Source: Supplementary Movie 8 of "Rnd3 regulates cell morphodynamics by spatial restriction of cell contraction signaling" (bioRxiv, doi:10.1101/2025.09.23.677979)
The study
The authors use TIRF microscopy, which images a thin layer at the cell's attached underside, to follow signalling by the small GTPases Rac, Rho and Rnd3 in living A431 cells (a human cell line). They perturb these proteins with light, chemicals or siRNA and ask how the signals affect each other and cell shape changes.

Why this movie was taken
It records Rac and Rho activity together in one A431 cell, with no knockdown or acute perturbation described for it. Both sensors are expressed at low levels and move from the cytosol to the plasma membrane where their target is active, so a brighter local signal is read as more activity. Green: Rac sensor (mCherry-3xp67Phox). Magenta: Rho sensor (mCitrine-2xRBD). The colours are display colours; overlap looks whitish. Single panel; 6 frames per minute (one every 10 s), 180 frames; printed clock in h:min from 00:00 to 00:29. A scale bar is shown, but its length is not stated in the available text.

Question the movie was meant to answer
Where and when are Rac and Rho active across the attached area of a cell, and how do the two signals relate to each other and to movements of the cell edge?

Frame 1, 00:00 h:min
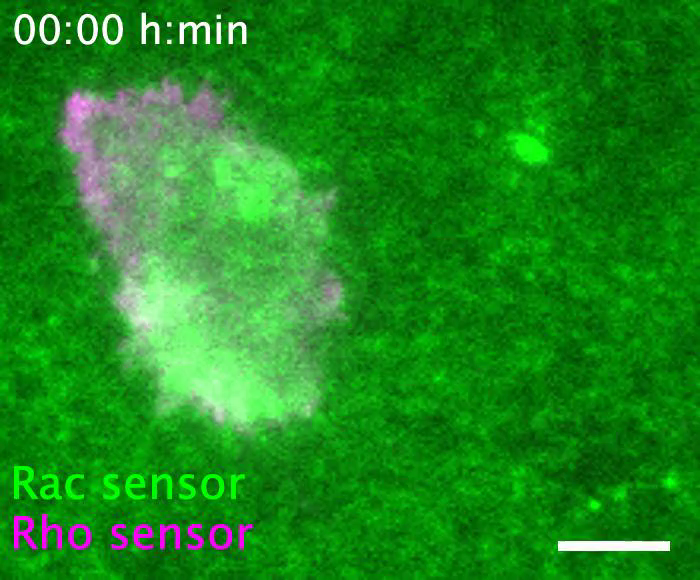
An A431 cell, an epidermoid carcinoma line, sits attached to the substrate, and its shape depends on two GTPase switches at the plasma membrane. When GTP-loaded, Rac drives branched actin assembly through WAVE and Arp2/3, which pushes the edge outward, while Rho acts through ROCK and myosin II to contract the cortex and through formins to build linear actin. The two are often described as mutual antagonists, and acute RhoA activation does lower Rac activity, yet photoactivated Rac1 raised Rho activity in about two thirds of A431 cells (PMC10724141). Each sensor binds its active GTPase and so gathers at the membrane, letting the movie test whether the two activities exclude, follow or accompany each other as the edge moves.

At the start the cell is already polarised. The Rho sensor dominates a thin, ragged rim around one end, strongest at its corner, with a small separate spot on one flank. The Rac sensor is enriched in a broad zone at the opposite end, where overlap suggests some Rho activity too, and in patches inside the cell nearer the Rho-rich end. The Rac-rich end is probably protrusive and the Rho-rich rim contractile, but one frame shows no movement. Closer membrane contact could also brighten both sensors, and high Rac-channel background makes weak Rac activity hard to judge.

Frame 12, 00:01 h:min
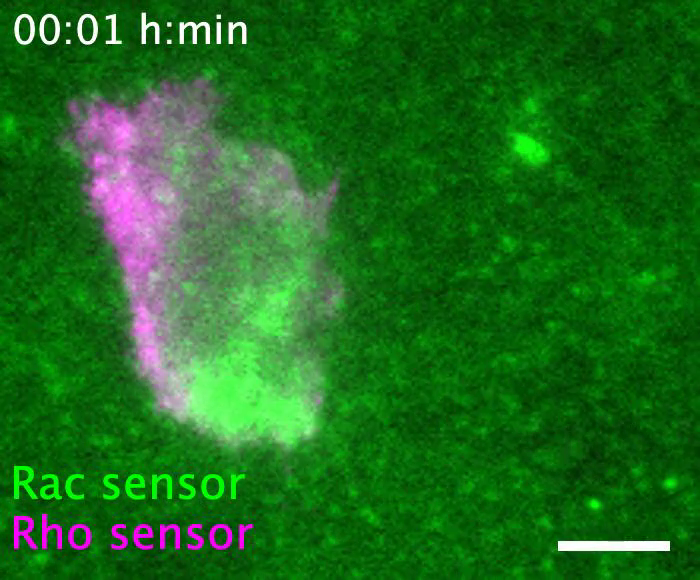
The cell rearranges its Rho and Rac activity within about two minutes, so the starting polarity was not fixed. Along one flank, where both sensors overlapped at the start, the Rac sensor fades within some 20 s and a Rho focus appears at the edge. The focus strengthens and broadens for about a minute, then thins, while Rho rises further along the flank until a nearly continuous band lines it. Because the two sensors change in opposite directions there, closer membrane contact alone cannot explain the switch.

The Rac-rich end first narrows to a rim, then recovers as a strong, wide patch reaching into the cell, and its edge advances slightly. This fits Rac-driven actin assembly. The Rho-lined flank straightens and draws in slightly in places, probably through myosin tension. Rho replacing Rac could reflect mutual inhibition, or delayed Rho activation by Rac-driven protrusion; one switch cannot separate these.

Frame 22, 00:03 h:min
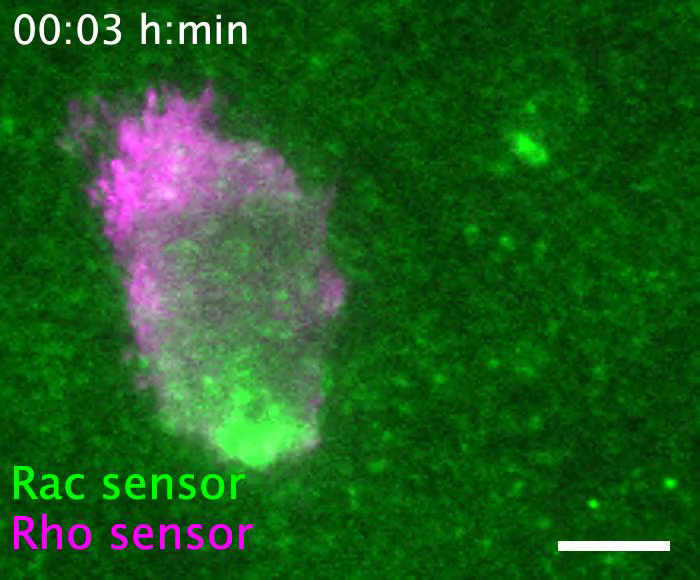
The cell sharpens its front-rear polarity, but through pulses rather than steady activity. At the Rac-rich end, the Rac sensor disperses over about 30–40 s, leaving only weak signal, and stays low for another 20 s or so. It then flares within about 20 s as a compact patch at the very edge, and that edge bulges outward. Collapse and re-ignition at the same place within about a minute suggest positive feedback with delayed inhibition, probably driving renewed actin assembly. Rho does not take over this end during the lull, so losing Rac is not enough to switch Rho on.

Along the flank, the Rho band shortens from the Rac-rich end, where Rac briefly rises in its place, reversing the earlier replacement. Rho meanwhile expands inward across the opposite end. There the corner withdraws, leaving faint strands that are probably retraction fibres still attached to the substrate. This supports Rho-driven myosin contraction, although retraction itself could also feed back on Rho.

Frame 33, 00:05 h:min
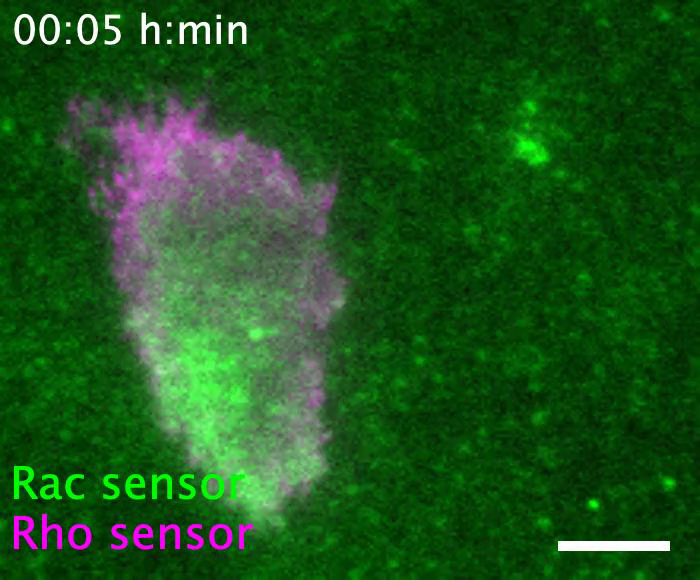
The cell's front sustains its Rac pulse for about a minute and advances into a tapered tip, then loses the intense edge activity within roughly 20–30 s. The edge stays extended as Rac fades, so the new protrusion probably holds for a while on existing actin and adhesions. Rac sensor then lies in a broader, weaker zone behind the edge and toward one flank. This could be an activity wave leaving a refractory front, or separate activation further back. As edge Rac falls, faint Rho signal shows at the tip and along the adjoining side, unlike in the previous lull; this fits delayed Rho activation or release from Rac inhibition.

Further rearward along the flank toward which the Rac zone later shifts, Rho first strengthens and a Rac patch briefly flares just inside it, so the two can be active side by side; the Rho band then recedes rearward. At the rear, Rho shrinks from a broad zone toward a rim as the edge draws in slightly, suggesting that the contractile pulse is subsiding.

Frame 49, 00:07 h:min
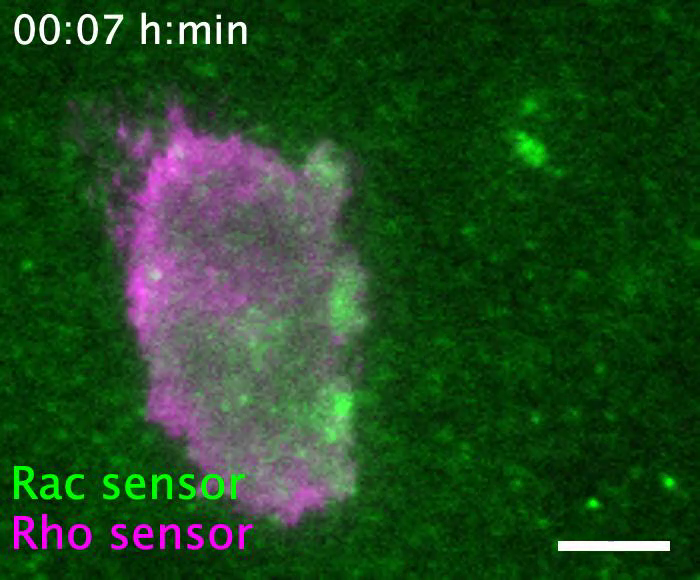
The cell turns its Rac–Rho polarity from end-to-end towards side-to-side. The Rac zone behind the front first condenses against one flank, then moves rearward along it over about 80 s and spreads across the cell before breaking up. This directional movement favours a travelling activity wave over the isolated activation I left open earlier. The flank bulges slightly where Rac arrived, and Rho lines that stretch within about 1.5 min, while it also brightens at the old front tip. Rho trailing Rac at both sites fits delayed Rho activation, although release from Rac inhibition remains possible.

On the opposite flank, a Rac pulse lasting about a minute runs near the front and dims; within the last 20 s or so Rac then flares in several separate patches on outward bulges. The middle bulge carried Rho beforehand, so recent Rho does not prevent Rac ignition. That side has advanced, probably through new actin assembly, while the Rho-lined flank nearer the rear and the rear corner draw in, leaving strands attached. The cell may be reorienting, but one switch does not establish lasting polarity.

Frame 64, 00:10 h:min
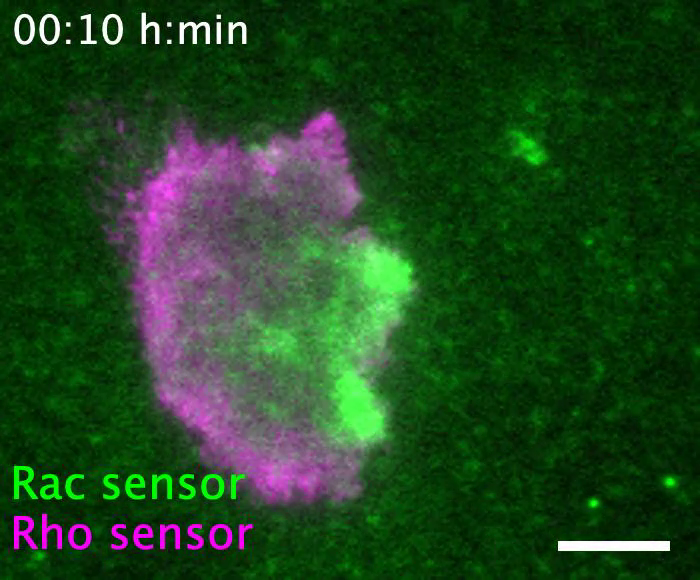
The cell commits to its new front: the flank where Rac ignited now advances as broad lobes, while Rho lines most of the remaining edge. The middle and lower Rac patches flare, briefly join into a band as the edge bulges outward, then break up, with Rac also appearing deeper inside. By the end, Rac is concentrated at two leading corners, with a weaker stretch between them. Protrusion matches Rac locally, as a Rac-poor notch beside the middle lobe stays behind, consistent with patchy Arp2/3-driven actin assembly.

The lobe near the old rear shows the full sequence. Rac flares, the lobe extends, Rac fades within about 40 s, and Rho then fills the tip while it remains extended. This again fits delayed Rho activation, though release from Rac inhibition is not excluded.

At the old front, Rho spreads inward for about a minute, then retreats toward the rim as that edge withdraws slightly, probably through myosin contraction. Lasting almost three minutes, the side-to-side polarity now looks more like reorientation than a passing flicker.

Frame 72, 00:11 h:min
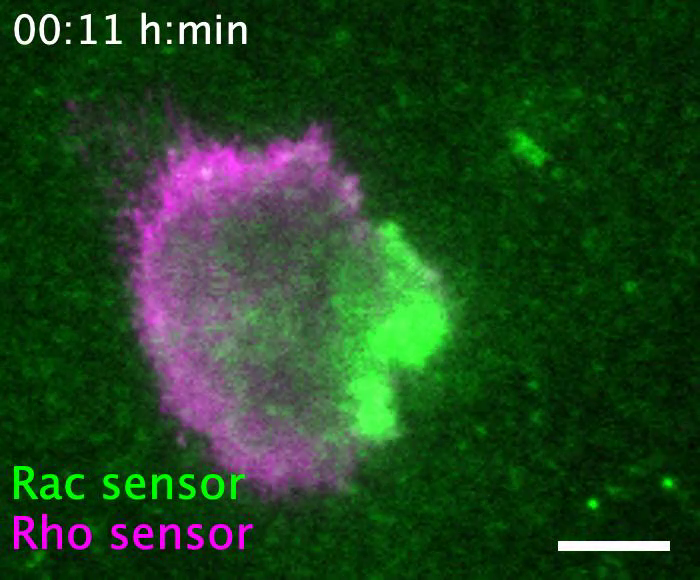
The cell concentrates its reoriented front into one dominant protrusion. Over roughly 80 s the middle lobe pushes out into a broad wedge while Rac fills it, probably through sustained Arp2/3-driven actin assembly. Rac does not simply persist there: it shifts from the old-rear side of the lobe to the opposite side, extends down the adjoining edge, and leaves only a thin rim and slight Rho overlap behind it. This favours activity travelling laterally along the front.

The corner nearer the old front loses Rac within about 30 s and gains faint Rho at its edge, then becomes strongly Rac-rich again by the end. Weak, recent Rho therefore does not block re-ignition. The deep Rac patch flickers and then fades, perhaps losing out to the front.

At the old rear, Rho intensifies into a wide band, and the lobe that Rho filled earlier now blunts and draws back. Rho preceded this retraction, supporting Rho-driven myosin contraction as its cause, although timing alone cannot prove it.

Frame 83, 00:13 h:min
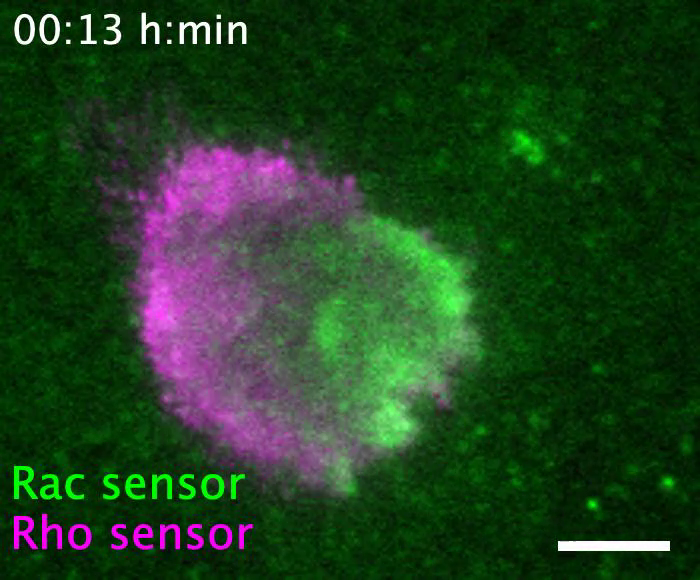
The cell turns its narrow wedge into a broad, convex front as Rac is redistributed rather than simply switched off. The compact Rac patch first thins and re-forms along the leading edge, strengthening again on the old-rear side, so lateral spread is not one-way. Rac then broadens inward and the notch beside the wedge largely fills, probably as new actin assembly joins neighbouring lobes.

Within about 20 s this broad Rac zone breaks down, leaving a rim on the old-rear side, activity toward the old front and a patch deep inside that condenses by the end. A wave moving inward could explain this, but so could separate ignition. Faint Rho overlap appears at the wedge's tip and nearby Rac-depleted edge, again following Rac.

Opposite the front, Rho spreads inward from the rim. The old-rear lobe retracts further and the rear margin draws in slightly, consistent with Rho-driven myosin contraction. With the opposite side advancing, the cell is probably beginning to translocate.

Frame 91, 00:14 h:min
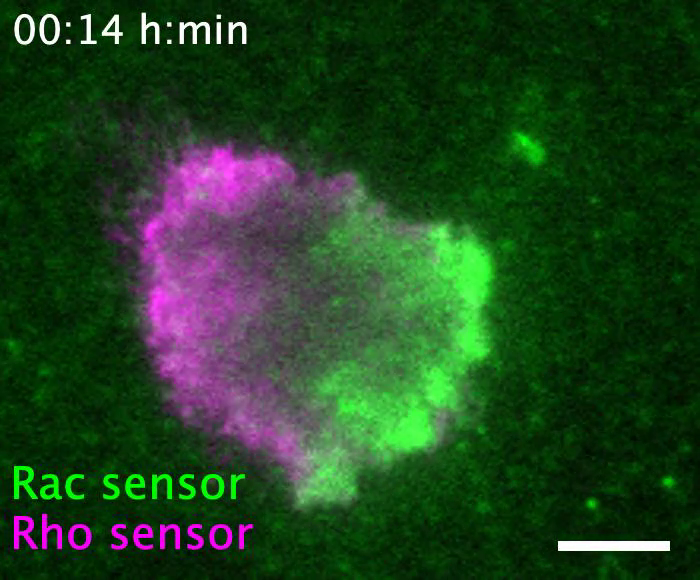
The cell re-ignites Rac across its reoriented front, which becomes broad and blunt instead of splitting into competing lobes. The deep patch disperses within about 20 s. Rac then fades at the wedge, leaving faint Rho overlap at its tip, while it surges in the lobe toward the old front. Within the next 40 s or so the wedge flares again and its edge advances, so both sites are strongly active together. A fixed Rac pool shared between lobes therefore explains this poorly; local excitable pulses fit better. Rac also spreads from the lobe into the notch beside it, which largely fills, probably through new actin assembly, before that band starts to fragment.

Near the old front, a small tip loses Rac, shows mixed Rac and Rho signal, then regains Rac and widens into a blunt lobe. Active Rho nearby therefore does not prevent renewed protrusion. Opposite, the Rho-rich margin persists and draws in slightly, strengthening the case for early translocation.

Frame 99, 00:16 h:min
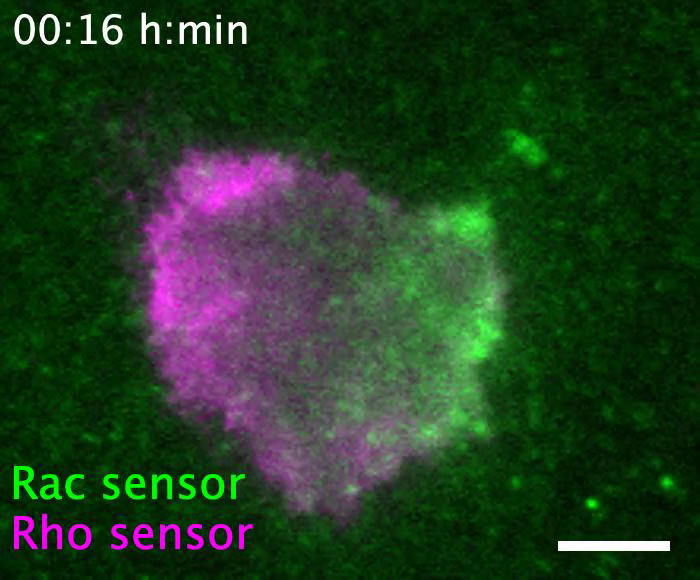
The cell lets its broad Rac pulse run down, and Rho takes over part of the ground Rac leaves. The two Rac sites first join into a rim along the new front. Rac then fades progressively from the side toward the old front and concentrates at the old-rear corner, which extends outward, probably through local actin assembly. Within the last 30 s or so this corner also dims, while a smaller Rac patch re-ignites along the mid-front edge, so the front is quieter but still excitable.

The small tip toward the old front loses Rac over about 40–50 s and stays extended. Rho appears to prevail there by the end, but only because Rac has gone: the Rho signal itself has not yet risen. Along the adjoining edge, where a strong Rac patch lay about 80 s earlier, Rho does rise. Rac loss and Rho gain are therefore not simultaneous everywhere. This favours delayed Rho activation over immediate release from Rac inhibition, although spread from the neighbouring Rho band could also contribute.

The Rho-rich rear barely moves, so front advance currently outpaces retraction, stretching the cell rather than clearly translocating it.

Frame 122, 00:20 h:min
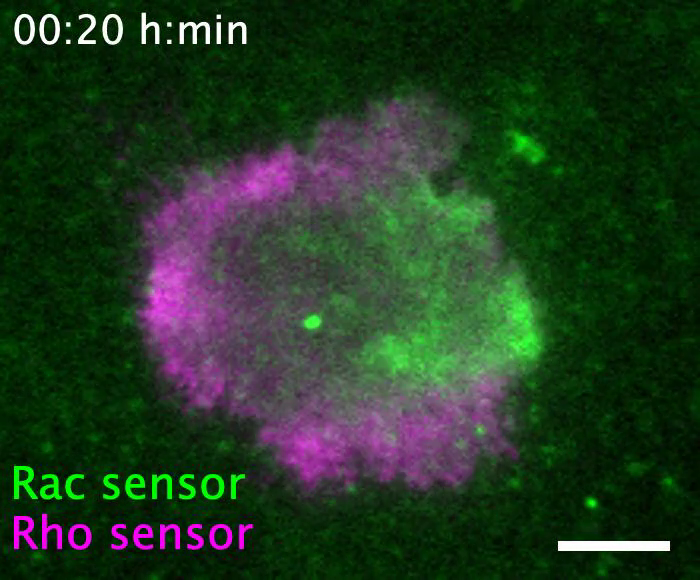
The cell breaks its single front into staggered pulses at three places, each running Rac first, then Rho. At the old-rear corner, Rac fades, and within about 80 s Rho lines the edge, peaks at the corner about 3 min after the Rac maximum, then declines while the corner holds. The lobe toward the old front follows soon after: Rac rises as it extends and fades within about 40 s, and Rho then climbs to a peak about 2 min after Rac's. On the old-rear flank, Rac ignites at a small site and drives out a new lobe, probably through Arp2/3. Rac then fades and Rho occupies the still-extended lobe. The older tip, empty of Rac at the start, also fills strongly with Rho within about 50 s. These repeats, out of phase and with lags of minutes, favour locally timed, delayed Rho activation, though slow release from Rac inhibition still fits.

Mid-front, Rac flares and the edge bulges again where Rho had been, or just beside it, about a minute earlier. The older Rho-filled tip shortens, but the Rho-filled newer lobes do not, so Rho does not promptly enforce retraction. The main rear stays Rho-rich and barely moves while the attached area grows by about 14%, so the cell mainly spreads.

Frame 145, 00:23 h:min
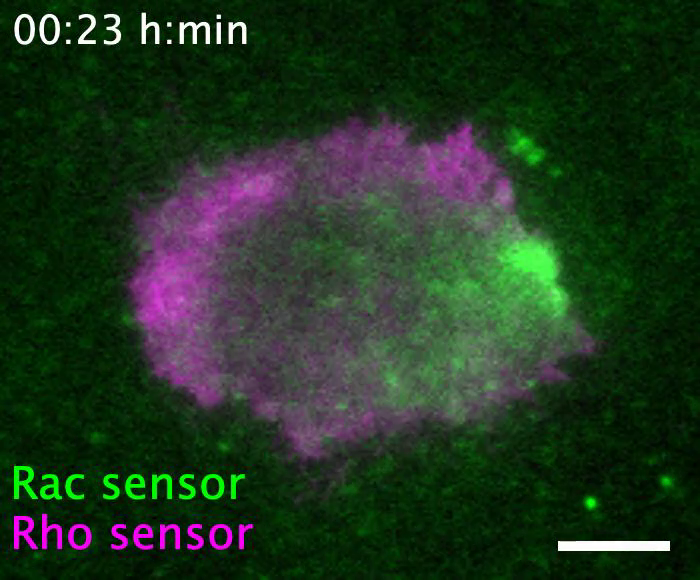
The cell runs another Rac-then-Rho sequence, this time in the cleft beside the Rho-filled lobe on the old-rear flank. Rac ignites there and condenses at the edge within about 40 s, then a new lobe pushes into the gap, probably through Arp2/3-driven actin assembly. Rho sharpens along the lobe's base while Rac still occupies its tip. The lobe then passes through a dim, mixed state before Rho fills it, roughly 80 s after Rac was last prominent. That gap makes instant release from Rac inhibition insufficient on its own; delayed Rho activation or spread from the neighbouring Rho zone fits better.

Mid-front Rac fades, leaving a pointed tip with weak Rho, then re-ignites beside it and the edge advances.

The Rho-filled lobes toward the old front withdraw strongly over about 2–3 min, leaving faint strands, as Rho thins to a rim. So the earlier non-retraction was at least partly a delay, consistent with slowly building myosin contraction. The Rho-rich rear does not retract, so Rho activity alone does not predict withdrawal.

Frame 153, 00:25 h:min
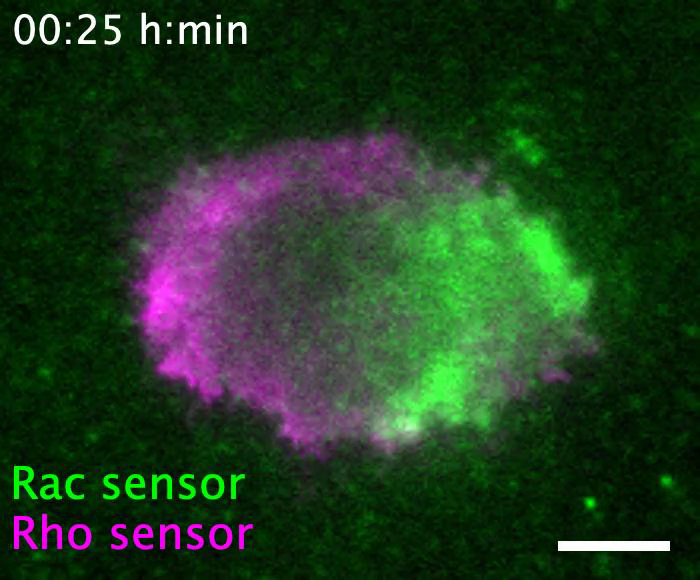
The cell re-establishes a broad Rac-active half behind its front. Mid-front Rac narrows to a rim, then strengthens and lengthens along an edge that pushes outward, probably through Arp2/3-driven actin assembly. About 40 s into the interval, Rac also spreads behind the front, and within another 20 s or so a patch condenses near the edge on the old-front side. That patch weakens, flares again and reaches the margin, where both sensors overlap. Rho had lined this margin at the start, so recent Rho again permits Rac ignition. Rac-poor ground separating the patch from the leading edge fits separate ignition, although a curved wave remains possible.

On the old-rear flank, the lobes Rho filled earlier now pull back as Rho dims, and Rac later approaches from inside. Retraction after Rho filling supports slow myosin contraction, with Rho activity falling as the membrane withdraws. The main rear margin stays in place even though Rho brightens along it, so strong Rho and retraction remain uncoupled there over this time.

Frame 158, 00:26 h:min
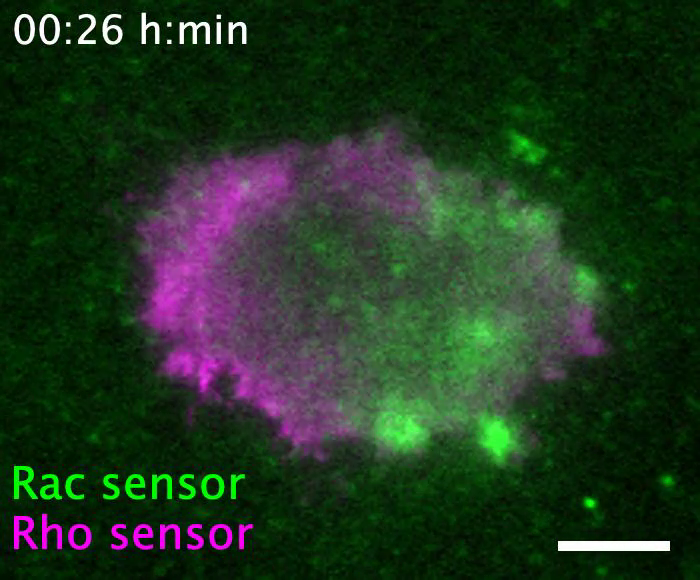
The cell ends its broad Rac pulse within about 50 s, breaking it into small foci at the edge. Along the leading edge, Rac withdraws progressively from the old-rear side, persists longest at the foremost corner, then dims there too. Rho rises within the last 20 s or so at the tip just beside that corner, while the edge stays extended. Rac is still visible next to it, so Rho's rise does not wait for complete Rac loss nearby.

On the old-front side, the Rac patch spreads along the margin, then resolves into two edge foci. The one nearer the front intensifies as a small lobe pushes out, probably through local Arp2/3-driven actin assembly. The other occupies the margin where both sensors overlapped, so Rac has prevailed there over recent Rho. Weaker Rac shifts about inside the cell between them and the front.

Rho spreads inward at the rear, and the half of that margin nearer the old front draws in, becoming notched and trailing strands. This fits local myosin-driven withdrawal; the other half barely moves, so the rear yields in sections rather than as one unit.

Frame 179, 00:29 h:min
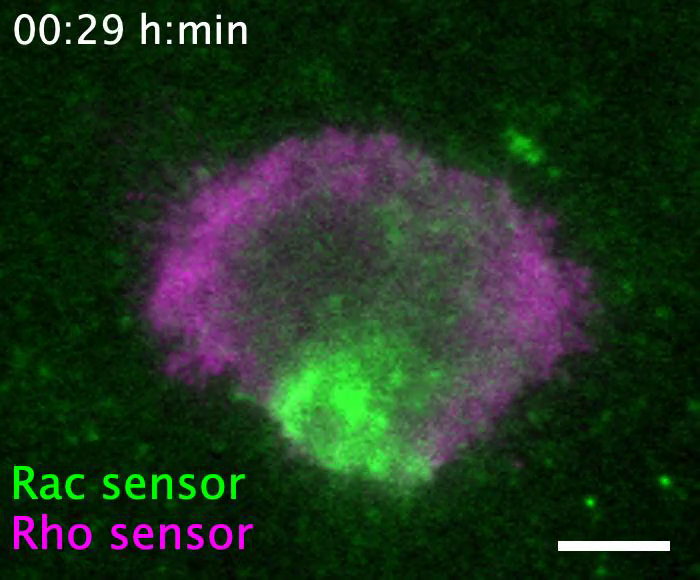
The cell swings its polarity again: Rac leaves the second front and gathers on the old-front side, while Rho takes over the edges it vacates. The two Rac foci give way to a broad zone that moves along this side toward the rear within about 80 s, invading margin that Rho had lined. There the edge pushes out and the lobes merge, probably through Arp2/3-driven actin assembly. Rac dims, then flares strongly at the end, so the new site pulses too. The orderly displacement suggests a travelling wave, though sequential ignition remains possible.

The small lobe shows Rho at its tip about 40 s after Rac was strong there, fills with Rho by about 80 s, and withdraws within roughly another minute. The foremost tip likewise extends, loses Rac, gains Rho and finally blunts as Rho spreads inward. Both support delayed Rho activation followed by slower myosin contraction.

The Rho-rich rear draws in further for the first two minutes while the foremost tip is still extending, then partly creeps back out as that tip withdraws. The attached area falls by about 6% in the last two minutes. Seen from the start, the cell has shifted by about half its initial width toward the second front, so it did translocate, but it reorients before any front lasts.

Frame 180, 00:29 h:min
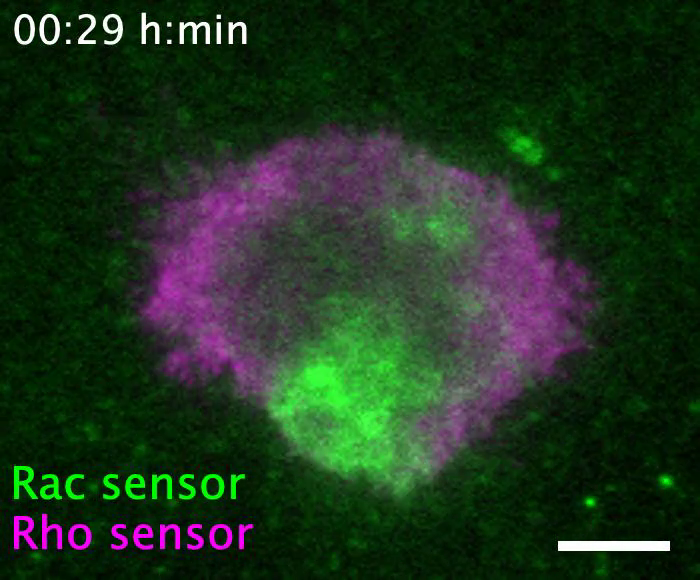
The cell carries its last Rac pulse inward from the new protrusion, within the same clock minute. The Rac zone reaches further toward the cell centre while its brightest core breaks into two and the signal along one side of the edge weakens. The tip still creeps outward slightly, with some Rho overlap, probably on actin assembly already under way. Inward spread fits a travelling activity wave, though an interval this short cannot exclude separate ignition.

On the far side of the cell, two small Rac foci strengthen just inside the Rho-lined margin. They may be a new ignition site, but the edge has not responded and they could still fade. One Rho-rich band becomes more diffuse and extends inward, and its margin hardly moves.

The movie therefore ends mid-cycle, without settled polarity. Across it, Rac repeatedly accompanies protrusion and Rho often follows, with retraction later and inconsistent. That timing favours delayed Rho activation but, without perturbation, cannot prove that Rac causes it.

